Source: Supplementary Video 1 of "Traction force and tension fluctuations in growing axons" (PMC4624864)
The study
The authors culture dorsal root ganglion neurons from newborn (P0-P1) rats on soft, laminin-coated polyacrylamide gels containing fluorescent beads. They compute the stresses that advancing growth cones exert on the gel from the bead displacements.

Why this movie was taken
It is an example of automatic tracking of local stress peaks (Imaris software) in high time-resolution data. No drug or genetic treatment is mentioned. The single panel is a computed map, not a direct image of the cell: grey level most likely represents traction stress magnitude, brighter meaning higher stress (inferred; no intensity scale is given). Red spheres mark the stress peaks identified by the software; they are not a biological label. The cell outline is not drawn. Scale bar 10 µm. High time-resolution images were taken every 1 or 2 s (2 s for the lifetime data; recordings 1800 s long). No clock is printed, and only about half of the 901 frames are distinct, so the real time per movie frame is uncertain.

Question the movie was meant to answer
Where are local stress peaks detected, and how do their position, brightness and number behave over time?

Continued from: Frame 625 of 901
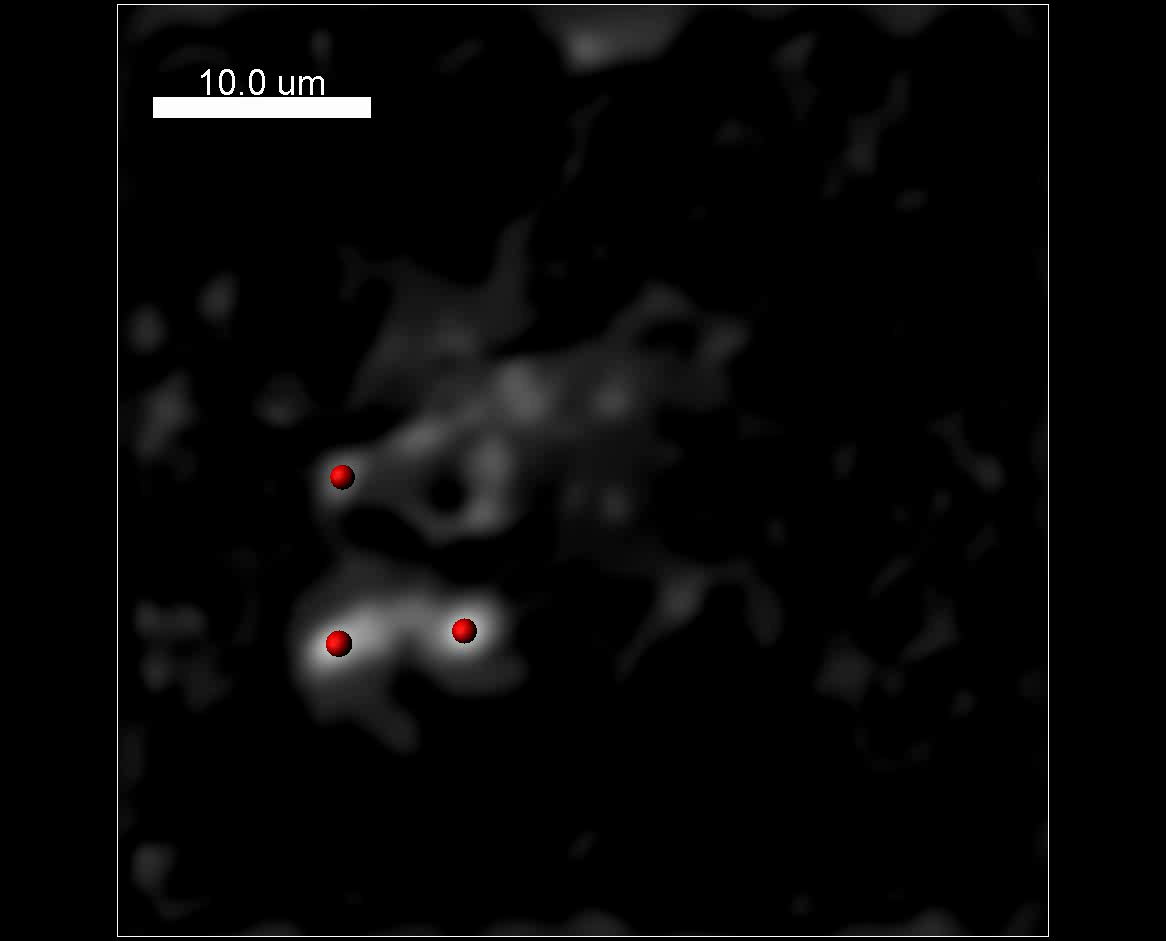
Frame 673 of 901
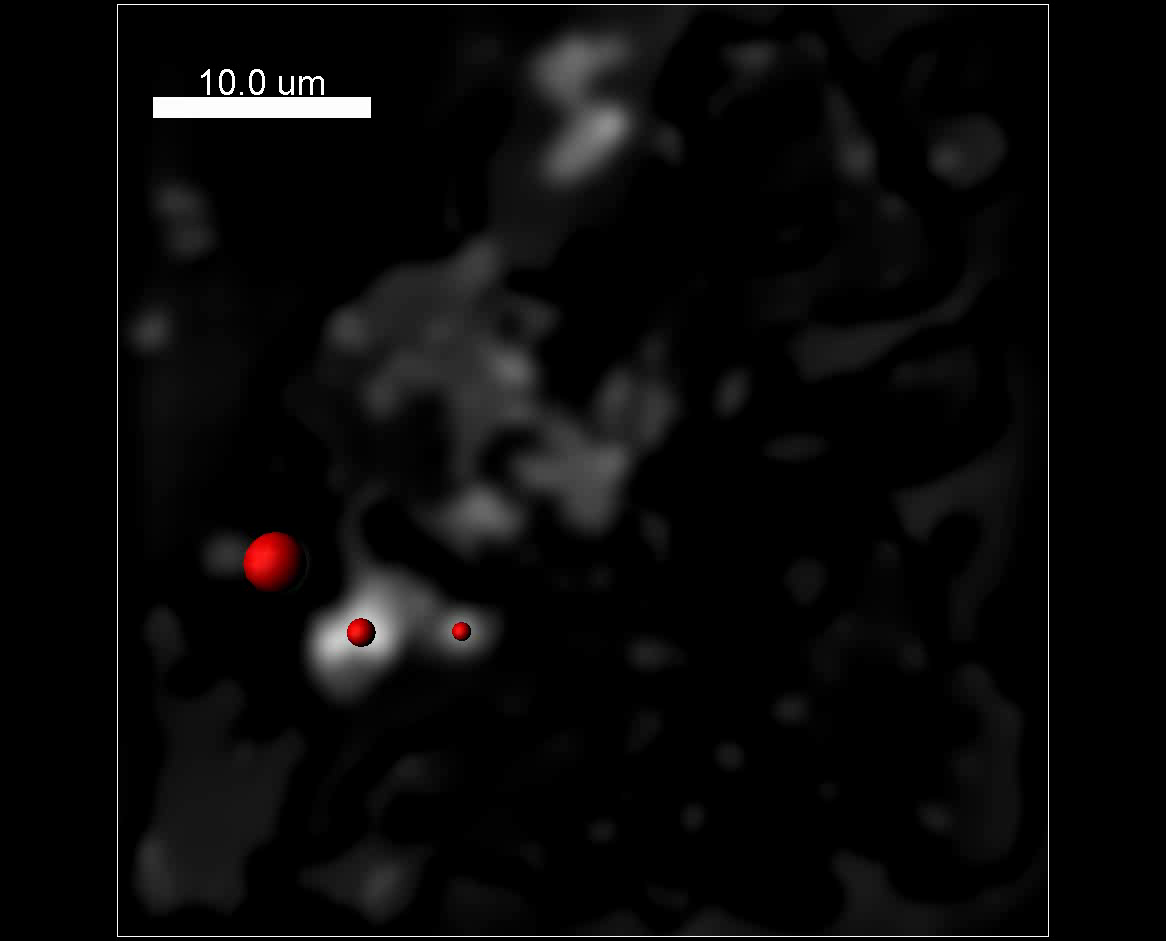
The growth cone now relies most on the flank peak, as its partner in the two-lobed site weakens and its grip on the cluster's side fails again. The partner stays within about 0.5 µm and roughly matches the flank midway before dimming, so its clutches probably slipped in place or lost actin drive. The flank marker shifts about 1–2 µm toward it, but an inner lobe had already brightened there and strong stress remains near the original position. This favours changing load among adjacent clutches over adhesion sliding.

The renewed grip near the former compact focus is short-lived: stress there weakens in place and loses its marker, returns once as a small marked focus, then vanishes. Two large spheres fill the gap before that return, over faint stress, as software bridging would. Low stress persists across the inner region without stable foci, perhaps from weak, rapidly changing adhesions. The latest large sphere also marks only faint stress.

The distant signal gains a second focus, which briefly rivals the main peaks and lies about 6–7 µm inside the map. That weakens the edge-artefact explanation, though its source remains unknown.

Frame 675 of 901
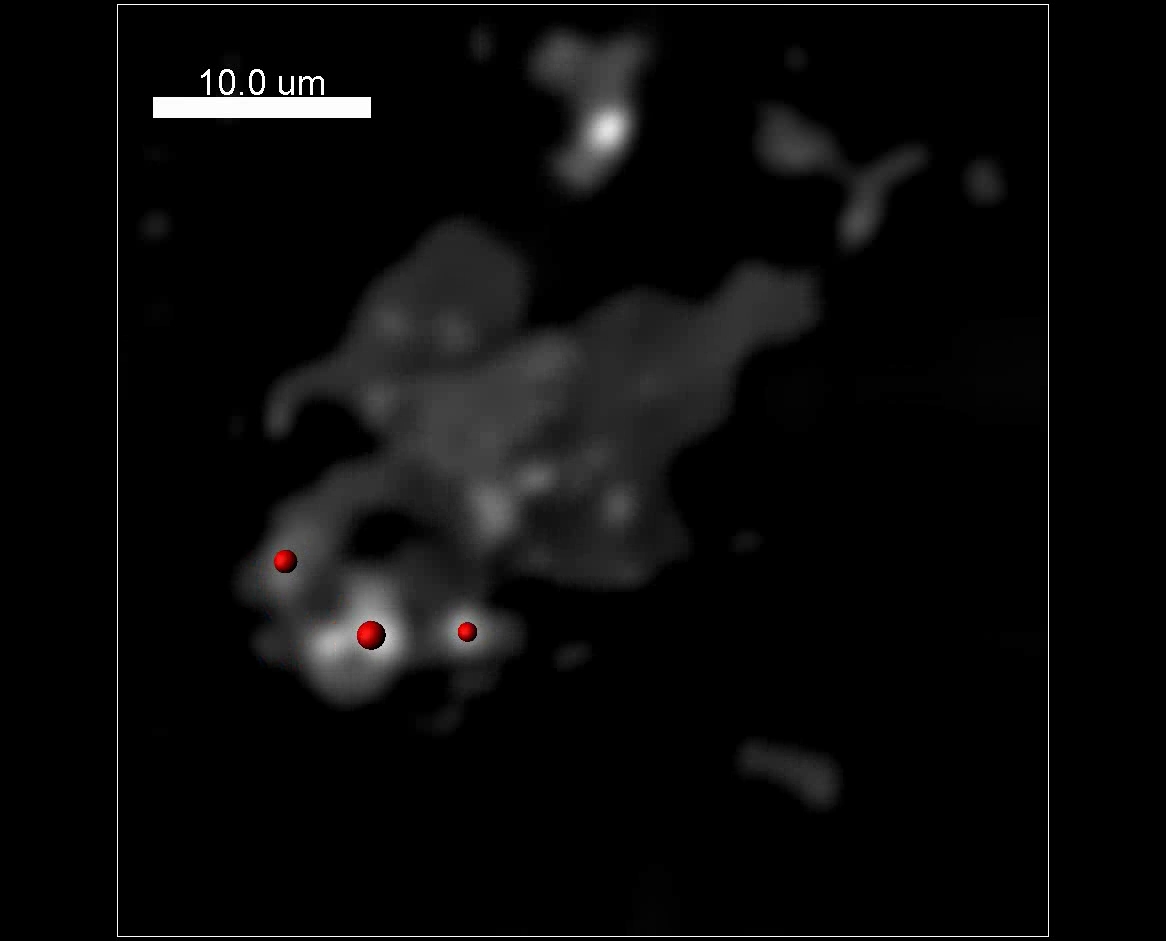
The growth cone keeps its main pull on the flank site and its weaker partner, which persist almost in place over this very short step. The flank patch now resolves into two adjoining lobes, and its marker shifts only about 0.5 µm toward the inner one. This probably reflects slightly uneven loading among neighbouring clutches, but one step cannot separate it from flicker.

About 5 µm from the flank peak, a weak band of stress now lies where the large sphere sat over almost none, and a small marker replaces the sphere. This supports gap-filling: the software probably bridged a brief loss until clutches there took load again.

Low stress across the inner region joins into a broad sheet as scattered signal elsewhere clears. So widespread and abrupt a change more likely reflects noise or scaling in the stress calculation than growth cone spreading. The distant signal sharpens to rival the flank site, its source still unknown.

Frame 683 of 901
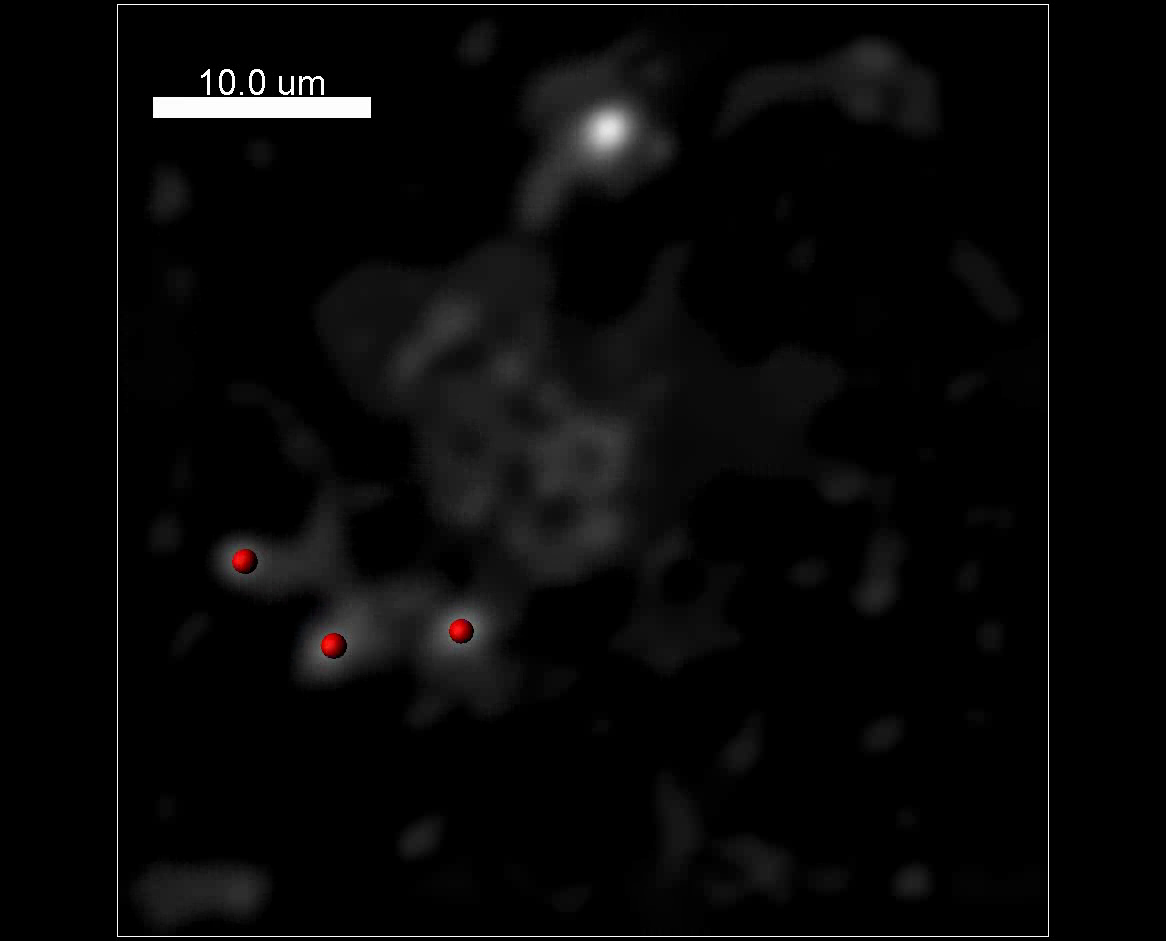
The growth cone is losing its dominant grip on the flank, leaving its remaining sites more evenly but weakly loaded. The two flank lobes briefly carry separate markers about 2.5 µm apart; then the inner, stronger lobe fades while the outer one persists almost in place. This supports two adhesions whose clutches can slip separately. The partner, moving less than 1 µm, now matches or slightly exceeds the flank.

The weaker outer peak drops out and is re-marked nearly 2 µm farther out, where a lobe already carried faint stress. Clutches there probably took load, though sliding remains possible. Within the flickering inner region, one weak focus about 5–6 µm from the partner holds position before fading, so that region was not wholly without stable foci.

The distant focus now far outshines every marked site. That relative change is real, but the growth cone weakening and the distant signal strengthening cannot be separated without an absolute scale.

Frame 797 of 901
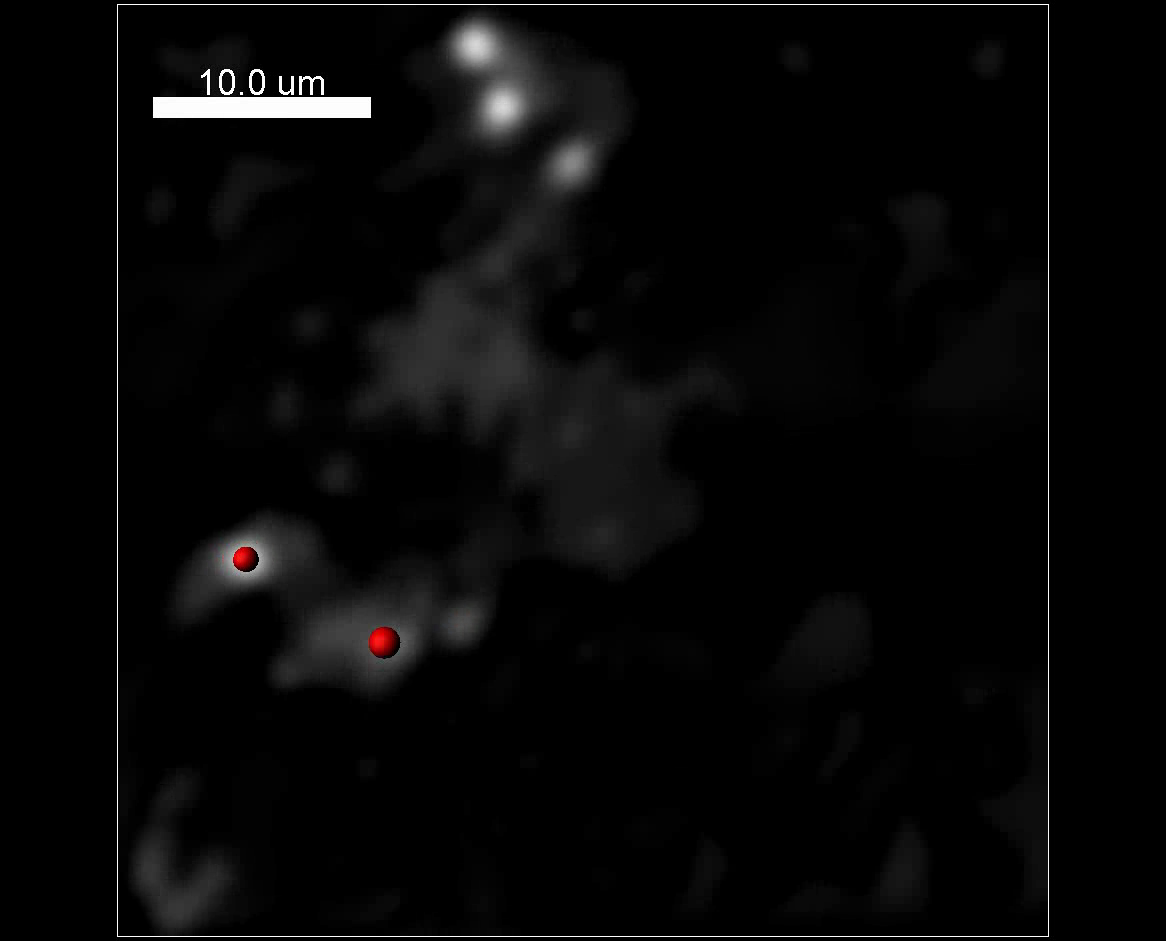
The growth cone has moved its main marked pull from the partner site to the outer peak, another handover that needs no sliding. The partner strengthens first as the flank's remaining outer lobe loses its marker, but then dims. The outer peak nearly fades, then rebounds within about 0.5 µm and stays dominant, probably as clutches re-engage and hold on a retained adhesion. Between these steps every marker briefly disappears while weak foci stay in place. A distant focus is brightest then, so if each map is scaled to its own maximum, part of this common dimming may be display rather than lost grip. A further peak is later marked intermittently about 3 µm from the partner, near where the flank's inner lobe had faded, suggesting reloading there. The partner, also marked on and off, ends as a weak, unmarked focus in place, so it has probably lost only part of its grip.

The distant signal resolves into three foci, which keep their places but trade brightness and usually outshine the marked sites. Low stress repeatedly links them to the weakly loaded inner region. This makes real traction, perhaps from another part of the same growth cone, more likely than earlier notes allowed, though without a cell outline a separate process remains possible.

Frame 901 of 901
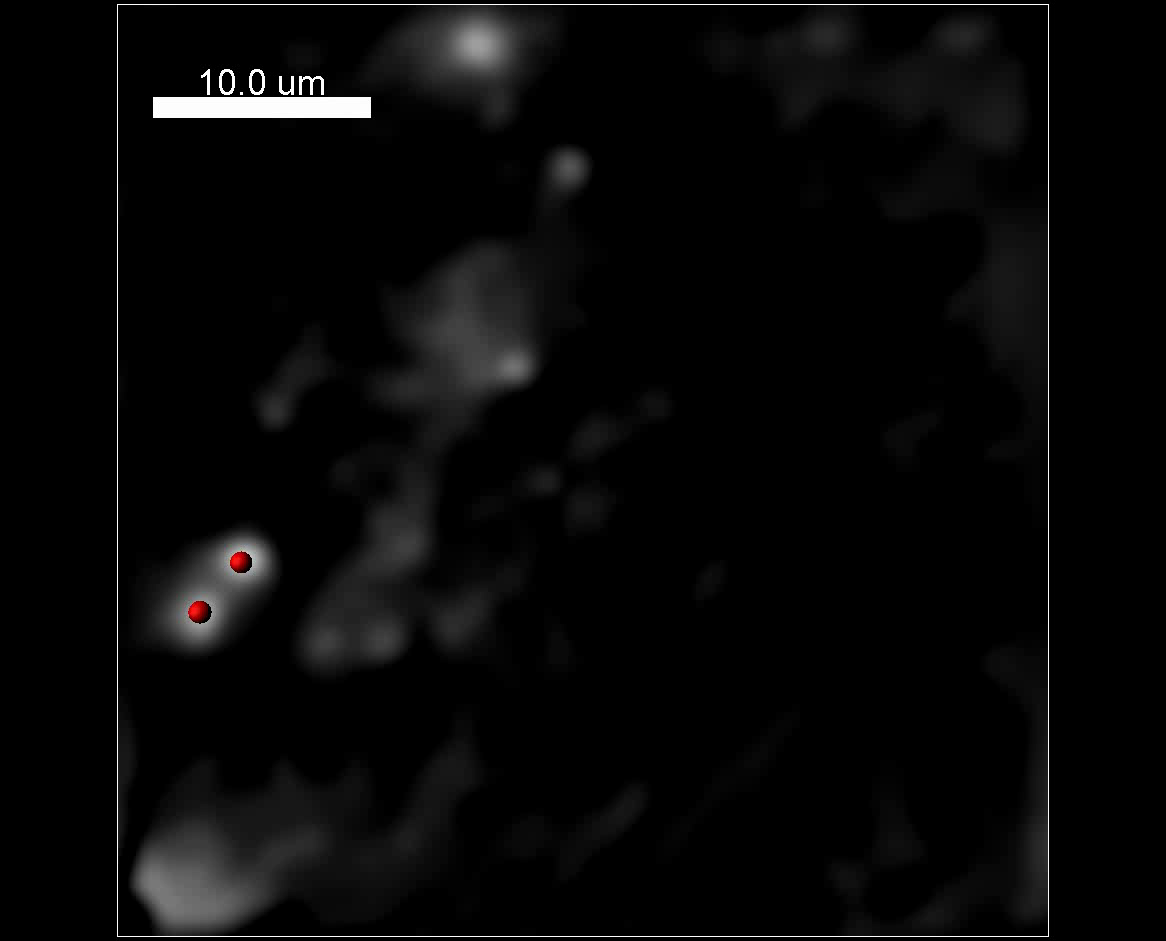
The growth cone is concentrating its marked pull in two neighbouring sites at the outer peak while its former partner and flank sites lose load. The outer peak stays within about 0.5 µm, so its clutches probably keep holding or are replaced in place. About 3 µm farther out, a weak lobe flickers, gains a lasting marker, then strengthens almost in place until it matches and briefly outshines the outer peak. This favours reinforcement of a weak adhesion over sliding. A large sphere briefly covers this lobe before its ordinary marker returns, again suggesting gap-filling.

The partner and the reloaded flank site are marked intermittently and end weak and unmarked, though low stress remains nearby, so some clutches may still hold.

The distant foci trade brightness; the middle one almost vanishes, and the outer pair now outshines the rest, reversing their earlier ranking. A broad unmarked patch about 12–13 µm from the pair brightens progressively, but it touches the map's edge and could be artefact.

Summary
The growth cone pulls on its substrate through a few small adhesions that load and fail at different times. In motor-clutch models, rearward actin flow loads laminin-bound integrins through clutch proteins, and stress drops when the bonds slip. This movie shows only the stress, so the clutch events are inferred. Times are movie frames, since real time is uncertain.

One site dominated until about frame 229, then pull spread to as many as seven marked peaks (327–337, 349, 449). From frames 353 to 479, load passed among an anchor, a central pair and a multi-lobed cluster. A two-lobed site led by 501, a cluster focus by 539, and the two-lobed site again by 599. Frames 625–683 centred on this site and its flank neighbour. By 797 an outer peak dominated the marked sites, and at 901 two adjoining peaks carried the main marked pull. Most handovers looked like stationary adhesions gaining or losing load rather than one adhesion sliding.

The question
Partly answered. The software detected peaks at discrete foci, typically about 4–7 µm from the nearest marked neighbour. Most moved less than about 1 µm while marked (40 of 47 followed peaks), and new peaks often arose where weak stress already lay (frames 85–335, 797–901). The first site stayed marked for about 270 movie frames and the last outer peak for more than 170, but most peaks lasted far less. Brightness fluctuated, sometimes collapsing within three movie frames and partly recovering within four more (351–357), and sometimes recovering in place (407, 539). Marked peaks numbered two at frame 1, seven at 335, four at 353 and 501, three at 625, none at 723–725 and two at 901. This is not an adhesion count: bright patches went unmarked (353, 497, 901). Large spheres share one size, lie over dim stress and mostly sit between ordinary markers at the same place, so they are probably software gap-filling. The brightest point usually lies near the top of the scale, even where no marker hides it, so each map is probably scaled to its own maximum. Absolute stress and lifetimes in seconds cannot be read without an intensity scale and clock.

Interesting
1. The main marked pull ends about 17 µm from its starting place although single peaks barely slide. The growth cone may advance by recruiting successive fixed adhesions. The displacement is clear; advance is fairly likely, since in the study's companion movie the traction centroid shifts about 26 µm along with an actin-labelled growth cone, but here there is no outline. Test: image the membrane and labelled paxillin during traction mapping.

2. Several sites lose stress and reload within about 1 µm (61–85, 353–407, 501–539, 683–797). Adhesions may outlast their clutch engagement. Moderately sure, since a local surge of actin pull on intact clutches, or a change in map scaling, would look similar. Test: image vinculin or talin together with actin flow, asking whether adhesion protein stays while flow speeds up during low stress.

3. Distant foci, unmarked apart from a few frames near 601, persist late, holding position while trading brightness (683–901). They could be traction from another part of the growth cone or its axon, perhaps balancing the marked pull, or from another process. Fairly sure they are not random noise, unsure of their source. Test: overlay the cell outline, compare stress directions and force balance, then sever or relax the suspected process.

